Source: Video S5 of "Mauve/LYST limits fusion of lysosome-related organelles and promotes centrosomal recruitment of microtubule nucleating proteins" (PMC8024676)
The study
The authors examine mauve (mv), the fly counterpart of human LYST, the gene mutated in Chediak-Higashi syndrome. They ask what it does in lysosome-related organelles (yolk granules in the early embryo) and in centrosomes and microtubules, using embryos laid by mutant mothers.

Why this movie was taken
It belongs to a live-imaging set made to follow up mitotic defects seen in fixed embryos; companion movies show a wild-type embryo and another mv-derived embryo. This one is a living syncytial embryo, in which nuclei share one cytoplasm, from an mv ros/deficiency mother. Tubulin-RFP (red) reports microtubules; Fzr-GFP (green) reports centrosomes and nuclei. The paper notes elsewhere that yolk granules autofluoresce in green. Single panel, spinning-disk confocal, one image every 2 min; printed clock is hh:mm, 00:00 to 02:48. No scale bar is visible in the frames seen, and the embryo's orientation is not stated.

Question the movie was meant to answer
How do nuclei, centrosomes and microtubules at the cortex of this embryo behave over time?

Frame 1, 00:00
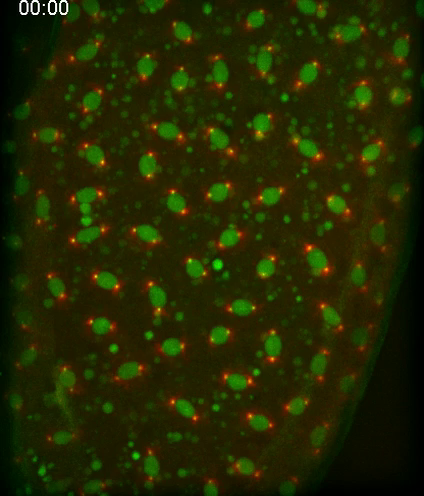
This embryo is a syncytium: its nuclei share one cytoplasm, and normally they divide in rapid, nearly synchronous cycles without cytokinesis, alternating essentially between S phase and mitosis on maternally supplied proteins. Each nucleus carries a centrosome pair whose microtubules build the spindle and help keep neighbours apart; after nuclei reach the cortex, four more divisions (cycles 10-13) normally precede cellularisation. Fzr, the fly Cdh1, is an activator of the APC/C ubiquitin ligase, but here its GFP fusion serves as a marker of nuclei and centrosomes. The experiment asks whether this machinery stays coordinated when the mother lacks normal Mauve.

At the start, most nuclei are in late interphase or prophase. Fzr-GFP fills smooth, oval nuclei from which tubulin is excluded, so their envelopes probably still hold. Most have two centrosomes on opposite sides, each nucleating a compact aster, and no spindle crosses the chromatin region. Centrosome duplication and separation have therefore largely succeeded in this round. The wide spacing suggests an early cortical cycle, perhaps 10 or 11, although lost nuclei could also thin the array. The round bodies without asters between nuclei are probably autofluorescent yolk granules; their varied sizes alone cannot establish a mauve defect without the wild-type comparison.

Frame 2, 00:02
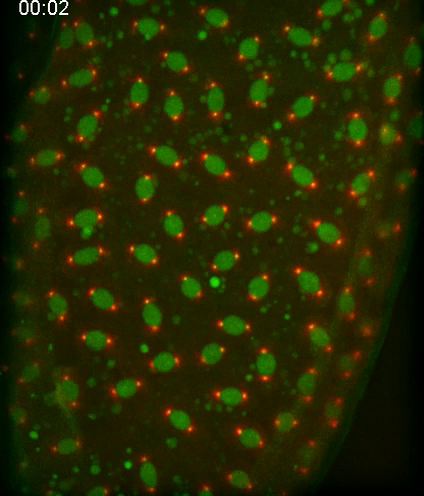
The embryo is still just short of mitosis, and the main event is bulk movement of its shared cytoplasm. The nuclei travel together along the embryo's long axis with their neighbour relationships intact, and a bright, probable yolk granule moves with them. Nuclei at one end of the field move two to three times farther than those at the other, so the array is slightly compressed. Simple stage drift would not do this. In wild-type syncytial embryos, cell-cycle-linked actomyosin contractions drive comparable flows; that is probably the cause here, though a focus or embryo shift may contribute.

The nuclei remain smooth and exclude tubulin, with no spindle fibres crossing them, so their envelopes probably still hold. The paired asters look somewhat brighter and sharper, consistent with centrosomes recruiting more nucleating material before mitosis, but focus could also explain this. Fewer granules appear among the nuclei, more likely because they left the focal plane than because yolk was consumed in two minutes.

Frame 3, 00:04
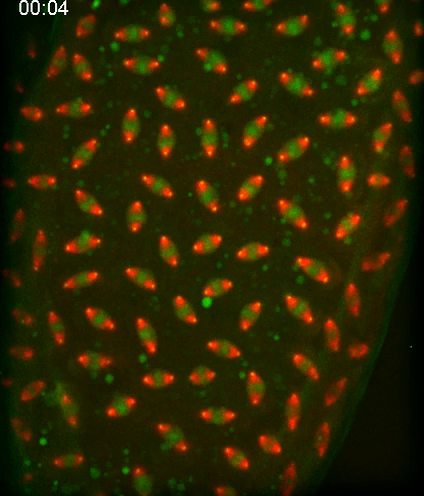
The embryo has entered mitosis almost in unison: within two minutes nearly every nucleus in focus has become a bipolar spindle. Tubulin, previously excluded, now forms dense caps reaching inward from both centrosomes, so the nuclear envelopes have become permeable. In fly syncytial embryos they open first near the poles, while membranes persist around the spindle. Fzr-GFP dims and loses its smooth oval boundary, probably by leaking into the shared cytoplasm rather than being degraded. Its remaining central zone suggests prometaphase or early metaphase, although chromosome alignment cannot be judged without a chromatin marker.

Most spindles keep the axis set by their centrosome pair, and Fzr-positive foci remain at the poles. The shared trigger, probably Cdk1 activation, and bipolar assembly therefore work in this round despite the maternal mutation; any defect may emerge later. Bulk flow continues, again faster at one end, carrying neighbours and the bright granule together.

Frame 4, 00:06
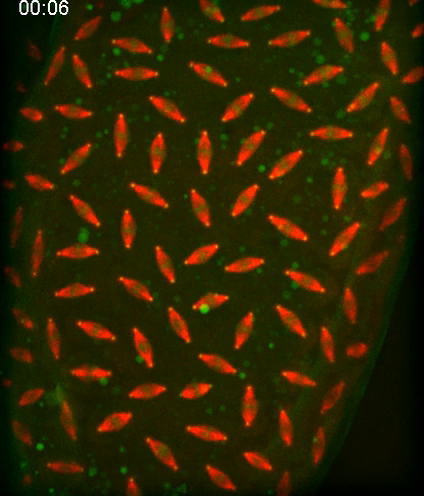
The spindles have matured to about metaphase, still almost in unison. Tubulin has spread from the polar caps into continuous, tapered spindles, roughly a fifth longer than before, probably as microtubules grow inward and motors slide them apart. Most retain a slightly tubulin-poor middle, probably where chromosomes sit, and no spindle shows a split midzone or paired daughter nuclei, so anaphase is not evident.

Most remaining Fzr-GFP has left the spindle region for the shared cytoplasm, leaving sharp foci at both poles. Centrosomes therefore still hold the poles focused, and neighbouring spindles stay separate. Despite the maternal mutation, no widespread spindle defect is apparent in this round.

The flow continues, but central spindles travel along the embryo while many at its flanks barely move. This shear argues against whole-embryo or stage drift, strengthening the case for cytoplasmic flow. The bright granule now overlaps a spindle, probably above or below it, without visibly breaking its bipolarity.

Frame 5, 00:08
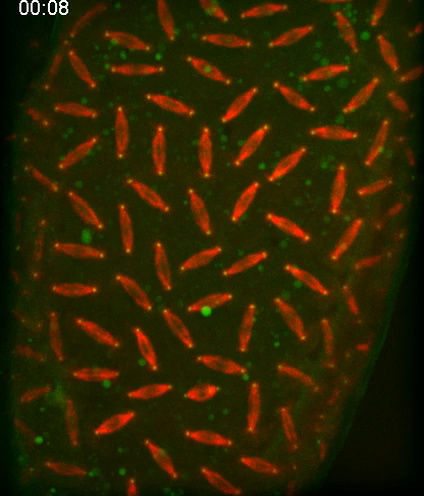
The embryo is probably crossing from metaphase into early anaphase, again nearly in unison. Most spindles are some 15-20% longer, and their tubulin is clearly dimmer, by roughly a quarter, often brightest along the edges. Shortening kinetochore fibres while motors slide the remaining microtubules apart would fit, driven by APC/C-dependent destruction of securin and cyclin B. Without a chromatin marker, and with no split midzone or daughter nuclei, I cannot confirm chromatid separation. Fzr-positive centrosomes still cap both poles, so bipolarity holds.

One spindle differs: it stays short, broad and bright, its middle is hollow, and its centrosomes sit slightly off its ends. It was already short at 00:06. Its tubulin has fallen only about a tenth, less than in its neighbours. Tilt could shorten it but would not readily explain its retained tubulin, so it is probably delayed or defective; isolated failures also occur in wild-type embryos. Its brightness argues against bleaching as the main cause of its neighbours' dimming. Spindles along one flank fade most, probably partly through focus.

Bulk flow has nearly stopped, leaving neighbours and the bright granule almost in place.

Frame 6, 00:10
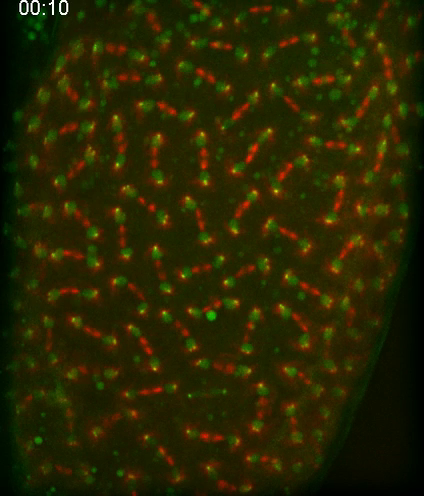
The embryo has gone from spindle to telophase in two minutes, again nearly in unison. Almost every spindle has been replaced by two daughter nuclei joined by a short tubulin bundle, the central spindle, often with a gap at its middle. Fzr-GFP has gathered again in smooth round bodies at both ends, so the new nuclei have probably regained envelopes and import as Cdk1 activity fell. This shows that most spindles segregated their chromatin into two masses, although small segregation errors would be invisible here. The poles moved apart only slightly, so movement of chromatin toward them probably did much of the separating.

Many outer poles now carry two Fzr foci with small asters: centrosomes are already splitting for the next cycle, as is normal in fly embryos.

The short spindle flagged at 00:08 has apparently failed. It has lost most of its tubulin, leaving a faint Fzr-bearing strand between two foci, with neither daughter nuclei nor a bright central spindle. One isolated failure cannot be attributed to the mutation.

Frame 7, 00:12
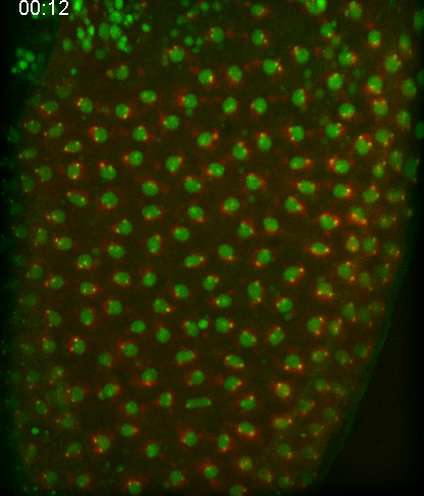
The embryo has entered the next interphase, nearly in unison. Its daughter nuclei have become larger, rounder and brighter, consistent with chromatin decondensing and renewed import of Fzr-GFP. The central spindles have almost all disassembled, leaving only faint tubulin remnants between some sisters. Freed of these links, nuclei are more evenly spaced at roughly twice the previous density. Their paired centrosomes remain attached and many have moved farther apart around the envelope, so this round's division and centrosome separation broadly succeeded. DNA replication has probably begun but is not reported here.

The failed spindle has become one elongated, Fzr-filled nucleus with no clear asters. It thus followed the shared cytoplasmic cycle into interphase, probably with undivided chromatin. In wild-type embryos, Chk2 can inactivate centrosomes of damaged nuclei, a possible explanation here.

Cytoplasmic flow has apparently resumed: nuclei at one end moved farther toward mid-embryo than those at the other, while probable yolk granules became more prominent behind them.

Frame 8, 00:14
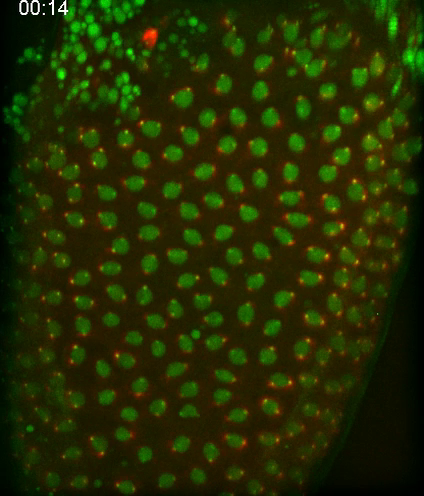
The embryo's nuclei are growing through interphase while their centrosomes prepare the next spindle axes. Nuclei are larger, by roughly 10% in diameter, and more oval, consistent with continued import and chromatin decondensation. Most centrosome pairs have moved from one side of the nucleus to widely separated or nearly opposite positions, probably through dynein and kinesin-5 activity on their microtubules. Tubulin links between sisters are gone, and the asters are more compact.

The failed nucleus has changed from a rod to a compact, irregular body. It remains at the cortex, still without clear asters and so probably without functional centrosomes.

Flow is now strong: nuclei near the yolk-rich end travel about three times as far toward mid-embryo as those at the opposite end, so the array is compressed, as cortical contraction would predict. Yolk granules fill the vacated region, and those along one flank look stretched, perhaps by shear or motion during exposure. A dense tubulin-rich body without nuclear Fzr appears among them, possibly a malformed spindle, a polar body or an aggregate.

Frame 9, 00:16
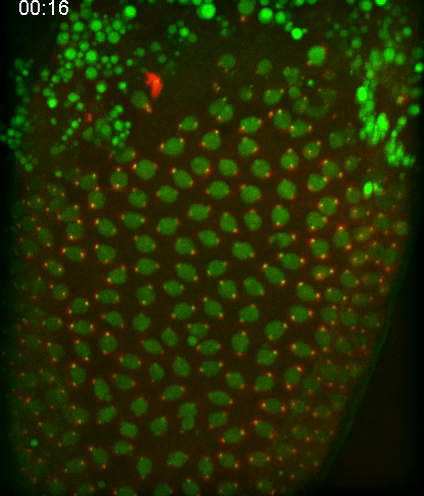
The embryo's nuclei are still in interphase and nearing their next mitosis, while cytoplasmic flow packs them together. Most centrosomes now sit as discrete asters on nearly opposite sides of slightly larger nuclei. These nuclei still exclude tubulin, and their dimmer Fzr-GFP could reflect dilution, bleaching or focus.

Nuclei near the yolk-rich end again travel about three times as far as those at the opposite end, shortening the array along its axis by roughly a tenth. The tubulin-rich body keeps pace with adjacent nuclei, while yolk spreads across that end. The bright granule among the nuclei now lags behind them, if it is the same one, so it probably lies at another depth.

The failed nucleus, still without clear asters, now abuts a neighbour that caught up with it, as expected if asters normally maintain spacing. Two faint Fzr-positive foci lie just beyond it, away from any nucleus, and may be centrosomes it has shed. A crescent-shaped body curves around a void near the yolk; an unlabelled vesicle could be indenting it, but this is a guess. One nucleus with paired asters looks notched only where it has flowed over a dark spot already present in the cytoplasm at 00:12, so this is probably a stationary obstruction rather than a nuclear defect.

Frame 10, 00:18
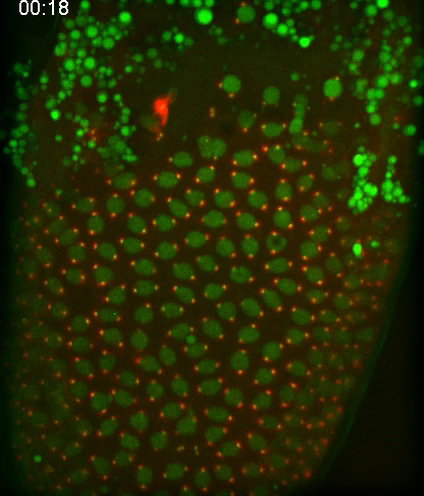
The embryo appears to be in late interphase, approaching mitosis: asters have brightened beside most nuclei and sit on nearly opposite sides, consistent with centrosome maturation. These nuclei still exclude tubulin, so their envelopes probably remain closed, despite their dimmer Fzr-GFP.

Cortical flow continues, two to three times faster near the yolk-rich end. Flank yolk granules now look round, so their earlier stretching was probably motion during exposure.

Some nuclei are losing individuality. The failed nucleus is no longer separable from its neighbour; they form one large body with a tail, through fusion or overlap. Near the yolk, a two-lobed body and a long rod also lack clear paired asters, while the crescent has straightened and carries several foci. Centrosome pairs without visible nuclei appear there too, either detached or above unfocused nuclei. Just beyond the failed nucleus, the two faint foci of 00:16 have become two small groups, each of two or more foci. They are probably the centrosomes it shed, now splitting or duplicating without a nucleus, although they could be rising into focus.

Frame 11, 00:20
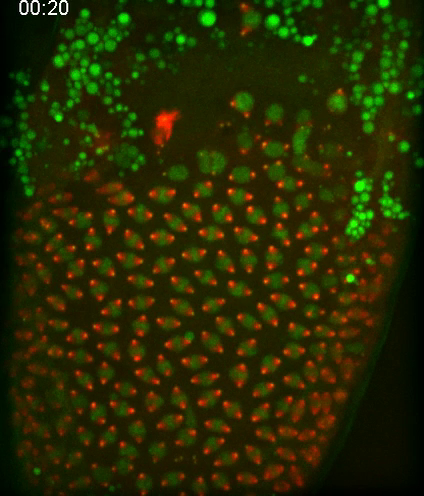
The embryo has begun its second mitosis of the movie, but this time entry is visibly graded. Across most of the array, dense tubulin caps now reach inward from both centrosomes while Fzr-GFP dims and loses its smooth outline, so envelopes have opened. Many flank spindles are already filled with tubulin, whereas most nuclei nearest the yolk remain smooth, Fzr-filled and tubulin-excluding. Cdk1 waves also spread mitosis in wild-type embryos; the lag here could reflect such a wave or delayed, damaged nuclei. One isolated nucleus amid the yolk does have tubulin flares, so position alone does not explain it.

The failed nucleus is again distinct, as a faint strand without tubulin beside a neighbour building a bipolar spindle; their earlier merging was therefore probably overlap, not fusion. The long rod likewise now appears as a round nucleus and a bent body. Nearby centrosome pairs without visible nuclei stay weak and build no spindles, consistent with detachment and a need for chromatin.

Flow continues at about half its earlier speed and is less graded, some one and a half times as fast near the yolk as at the far end.

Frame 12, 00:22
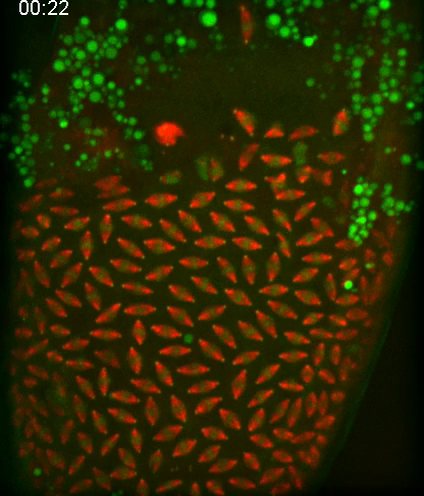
The embryo has assembled about-metaphase spindles across almost the whole array, catching up to the stage of 00:06. Tubulin forms tapered spindles with a poorer middle, and Fzr-positive foci cap both poles; no daughter nuclei are visible. Most lagging nuclei near the yolk now have spindles too, including the isolated one, so their delay was brief and fits a mitotic wave.

The exceptions track with centrosome defects. A rod and one of two touching nuclei, neither with a clear aster pair, remain Fzr-filled without obvious tubulin; centrosomes help trigger envelope breakdown in other systems, so their absence may delay these nuclei. A nucleus whose centrosomes lay on the same side has a squat spindle beside its Fzr-filled remainder. Nearby, crowded asters have made a branched, probably multipolar spindle touching a neighbour. The failed nucleus's strand is no longer distinct, through Fzr release or focus.

Flow slows again as spindles form. It is still somewhat faster near mid-edge by the yolk, but along one flank the array's edge has already begun to slip back toward the yolk. The tubulin-rich body has rounded up.

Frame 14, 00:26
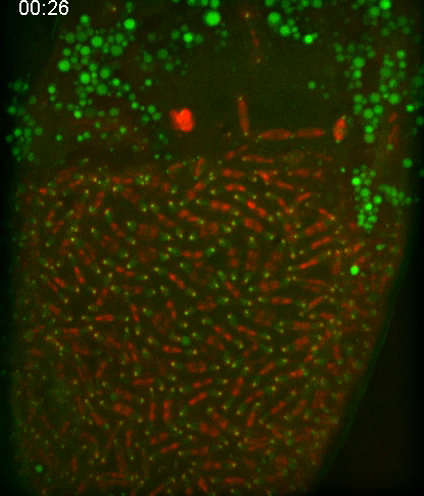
The embryo has passed from metaphase to early telophase across most of the array. Spindles first lengthened and lost their Fzr-rich middles, then gave way to short tubulin bundles, many split at midzone, between separated poles. Fzr-GFP now forms small caps beside the polar foci, consistent with compact daughter nuclei starting import as Cdk1 activity falls.

Exit is graded like entry: several spindles nearest the yolk remain undivided, two of them end to end, while the isolated early-entering one already has widely separated poles and a thin remnant between them. A mitotic wave or local delay could explain this.

The branched spindle left a Y-shaped midzone with foci around it, supporting multipolar division and probably uneven chromatin partition. The rod kept Fzr longest, then became a faint patch without clear daughters. Elsewhere several foci cluster tightly, so daughters of neighbouring spindles may be colliding.

Near the yolk, flow has reversed: the tubulin-rich body and bright granule move back toward that end while mid-array stays put, probably through cortical relaxation and spindle elongation.

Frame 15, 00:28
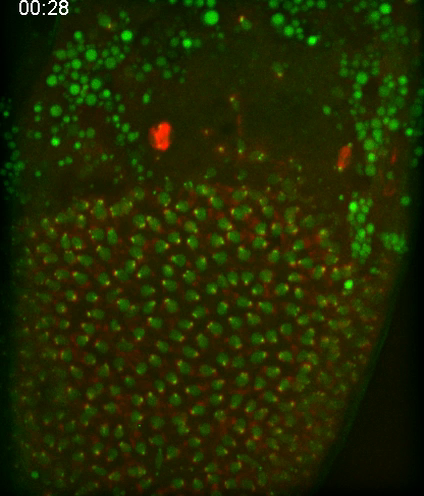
The embryo has returned to interphase across most of the array. Central spindles have almost all disassembled, and Fzr-GFP fills rounded nuclei, consistent with re-formed envelopes and nuclear import. Most carry closely spaced centrosome foci on one side, so this division and centrosome inheritance broadly succeeded.

Most late spindles near the yolk have now exited; one leaves a thin tubulin remnant between small daughter nuclei, and the isolated early one has given two well-separated daughters. One spindle beside the flank yolk remains bipolar and undivided. A local checkpoint arrest or slow exit could explain this; a simple wave now fits it less well.

Some defects persist. Two asters near the yolk have no visible nuclei, nuclei touch or overlap at the array's edge, and an Fzr-filled strand without clear asters lies far from the yolk, resembling the earlier failed nucleus.

Flow toward mid-embryo has resumed after telophase, as in the previous cycle, pulling the array's edge, bright granule and flank yolk along, which supports cell-cycle-linked contraction.

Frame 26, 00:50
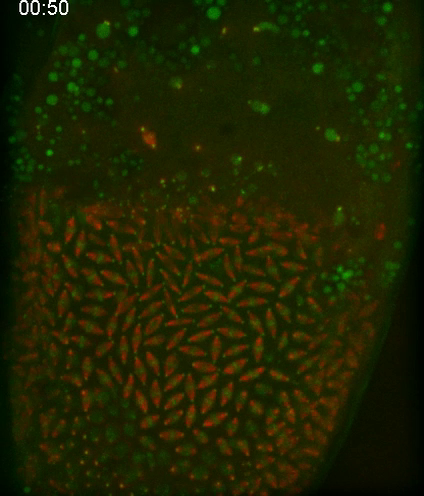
The embryo has passed a longer interphase and entered its third mitosis of the movie as a slow travelling wave. The longer interphase fits wild-type slowing through Chk1 as nuclei multiply, and wild-type blastoderm divisions also proceed in waves (PMC3616919). Spindles first formed among the isolated nuclei and at the yolk-facing edge around 00:40, reached mid-array by 00:46 and now fill most of it, while the far end still holds Fzr-filled nuclei and separate asters. The edge is already showing Fzr bodies and foci again, so exit follows the same direction. Nuclei nearest the yolk lagged last time but lead now, perhaps because Cdk1 activation began there. The array creeps back slightly toward the yolk from about 00:42, but far too little to refill the vacated region.

Most mid-array spindles are bipolar, but edge nuclei built chained, branching tubulin structures, probably because crowded asters joined neighbours. Unusually large nuclei appeared there during interphase, suggesting polyploidy or fusion. Isolated nuclei amid the yolk made stubby spindles, then regained Fzr, some without clear daughter pairs.

The tubulin-rich body became barrel-shaped, with Fzr foci at both ends, and stayed filled with tubulin throughout its neighbours' interphase, so it is probably a spindle that failed to leave the previous mitosis. It has now lost most of its tubulin.

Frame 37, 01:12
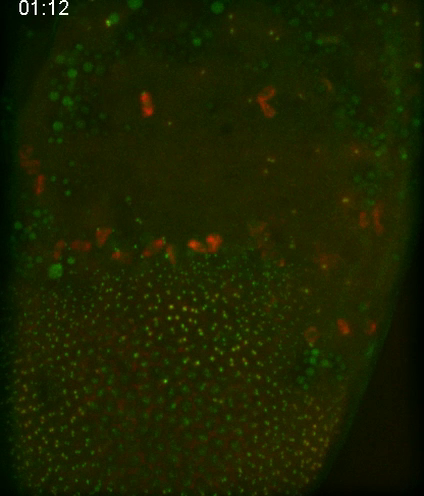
The embryo has split into two cell-cycle populations. The crowded array left mitosis from the middle of its yolk-facing side, reaching its centre around 00:54, its flanks by about 00:58 and its far end by about 01:00. It is still in interphase at 01:12, with dense centrosome foci, faint Fzr-filled nuclei and no spindles. The large nuclei outside it regained Fzr, then filled with tubulin again, and did so in sequence: a few toward the yolk-rich end and the flanks by 01:02-01:04, two deep in the yolk by 01:06, and those along the array's edge by 01:10. This order suggests a mitotic wave confined to the sparse zone. Known density sensing could explain the split: crowding slows cycles through Chk1, whereas sparse nuclei, even if polyploid, face a low local nucleus-to-cytoplasm ratio.

These spindles are blunt, bent and mostly lack clear polar foci, while separate foci lie nearby. Chromatin-driven assembly after centrosome detachment is likely. The V-shaped one arose where two nuclei had been touching, probably joining their spindles.

The former tubulin-rich body became a round Fzr-filled nucleus by about 00:56 and is one of those that re-entered mitosis, so it still cycles without visibly producing separated daughters.

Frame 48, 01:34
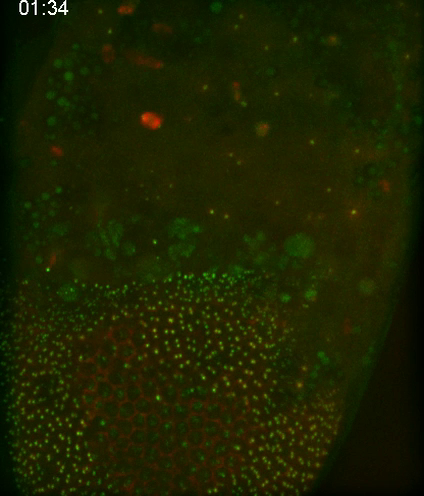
The embryo's two populations have diverged further. The crowded array stays in interphase throughout, and a tubulin honeycomb has gradually sharpened around its central nuclei, while shallower focus elsewhere shows mainly centrosomes. This resembles the microtubule baskets of wild-type cycle 14, when zygotic control lengthens interphase before cellularisation; furrows are unlabelled.

Sparse nuclei keep cycling. Spindles along the array's edge lost their tubulin by 01:18 and became large, lobed, mottled Fzr-filled nuclei without clear daughter pairs. Failed segregation followed by exit would explain this and raise ploidy. Deep in the yolk, the V-shaped spindle instead probably gave two round nuclei, distinct by 01:24. Spindles reappear toward the embryo's yolk-rich end from 01:30, and these two nuclei regain tubulin by 01:34. Cytoplasmic oscillations apparently continue there, while edge nuclei lag.

One spindle does not exit: the former tubulin-rich body, filled with tubulin since 01:06, has shortened into a bright barrel with Fzr foci at both ends and holds it for some 28 minutes. This is its second prolonged mitosis. Persistent checkpoint signalling is a possible cause, and its neighbours' exit suggests the arrest is local.

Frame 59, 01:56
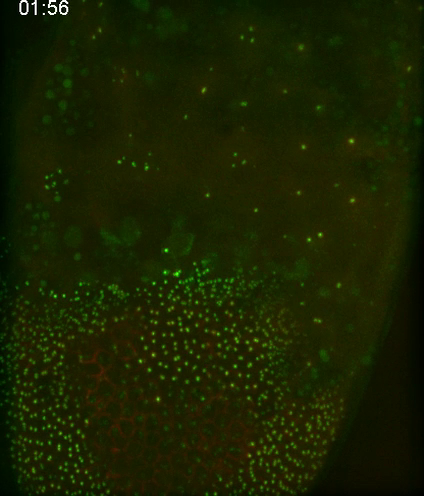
The sparse nuclei go through one more mitosis while the crowded array stays in interphase, now for nearly an hour, which supports a cycle 14-like pause. Along the array's edge, tubulin appears first at one flank at 01:36-01:38, involves most large Fzr-filled nuclei by 01:42 and is gone by 01:52, without clear daughter pairs. Entry is patchy: in one two-lobed cluster a single lobe fills with tubulin while its partner stays Fzr-filled, so these are probably separate nuclei, and one lobed nucleus farther along skips this mitosis or is delayed.

The barrel spindle finally exits, some 45 minutes after it formed. It stays bright until 01:48, shrinks to a remnant by 01:52 and leaves only faint foci, consistent with mitotic slippage.

In the yolk, Fzr foci brighten and clusters of three to about eight appear without visible nuclei. Centrosomes may be duplicating independently of nuclei, as known in fly embryos, although some could be rising into focus.

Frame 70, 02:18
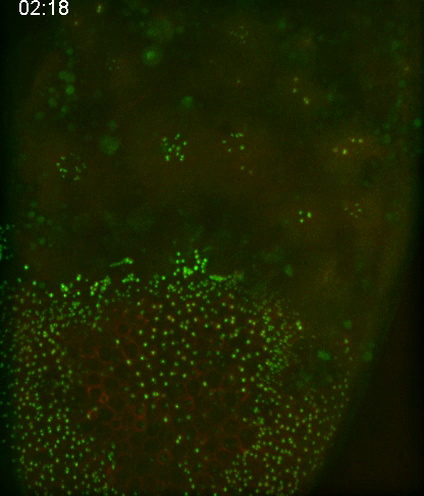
The embryo's free centrosomes keep multiplying in the yolk while visible nuclear division stalls. One cluster, trackable throughout, grows from about eight Fzr-positive foci to about a dozen with no visible merger, and several isolated foci give way to small groups. This strengthens the case for nucleus-independent duplication. In fly embryos depleted of mitotic cyclins, autonomous Plk4 oscillations can drive such duplication (PMC7327525); convergence and focus may also contribute here. Two clusters form rings, perhaps around an unlabelled body. Daughters stay grouped and gain little tubulin, so weak microtubule nucleation may limit their dispersal.

The large edge nuclei fade without refilling with tubulin, so no new mitosis is evident; they may have sunk, bleached or degenerated. Along the same edge, centrosomes crowd into brighter clumps, and one string condenses by 02:04 into a persistent rod, suggesting aggregation.

The crowded array remains in interphase, about 80 minutes after its last division. Its central tubulin network now shows more rounded but uneven outlines, consistent with perinuclear baskets and irregular packing; cellularisation itself cannot be judged.

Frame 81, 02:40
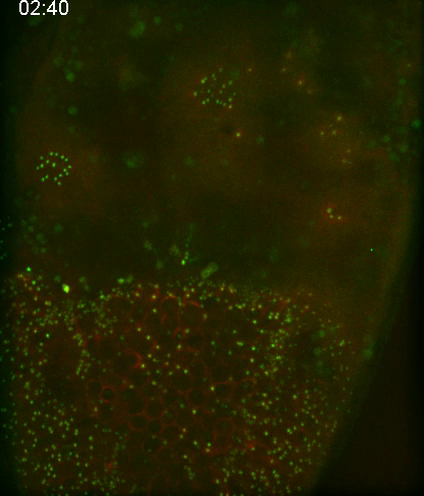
The embryo's free centrosomes in the yolk are gathering into larger groups, and no visible nuclear division has resumed. Two neighbouring clusters near mid-yolk join by 02:24, then round up as one group of about 20 Fzr-positive foci while moving toward the yolk-rich end, so convergence accounts for this group's size. The flank cluster is different: without a visible merger it reaches about 17 foci by 02:30 and brightens into an evenly spaced ring, which favours duplication, although recruitment or focus could add to it. Regular spacing suggests mutual repulsion by microtubules, perhaps around an unlabelled body; diffuse tubulin surrounds several groups, but no spindle forms.

The crowded array remains in interphase, about 100 minutes after dividing. From 02:32 its tubulin outlines sharpen and reach the yolk-facing edge, where some are unusually large, suggesting enlarged nuclei. Tubulin signal rises over the yolk at the same time, after a dip at 02:28, so focus probably contributes. Centrosomes at that edge become fainter and patchier, and edge clumps shrink or condense, through deeper focus, sinking or loss. Wild-type embryos at 25°C would usually be gastrulating by now; no folding is visible, hinting at stalled development.

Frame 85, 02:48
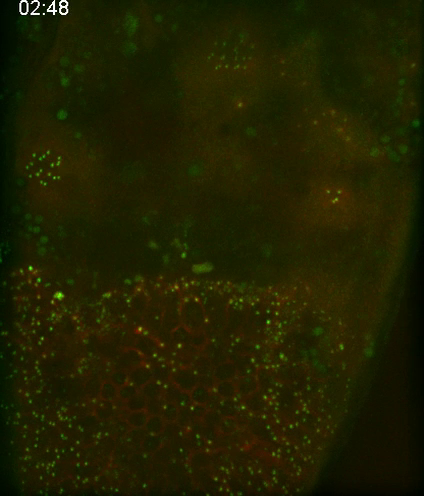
The embryo ends with its divisions stalled: no spindle forms, and the crowded array stays in interphase. Around its central nuclei the tubulin outlines persist, some still unusually large at the yolk-facing edge. The small Fzr foci there grow sparser and the string of foci beyond it shortens, through dispersal or loss of focus.

Free centrosomes in the yolk stay grouped. The mid-yolk cluster and the single focus trailing it travel together toward the yolk-rich end, much farther than nearby yolk granules or the flank cluster, so local flow at their depth probably carries them. The flank cluster keeps about 17 foci and the mid-yolk one, though dimming, nearly 20, so no new duplication round is evident. The flank ring loosens and the mid-yolk group flattens, which weakens my suggestion that a fixed body organises them; mutual microtubule repulsion remains possible.

Overall, early rounds were mostly normal; later, centrosomes and nuclei parted company. Linking this to Mauve requires the wild-type comparison.

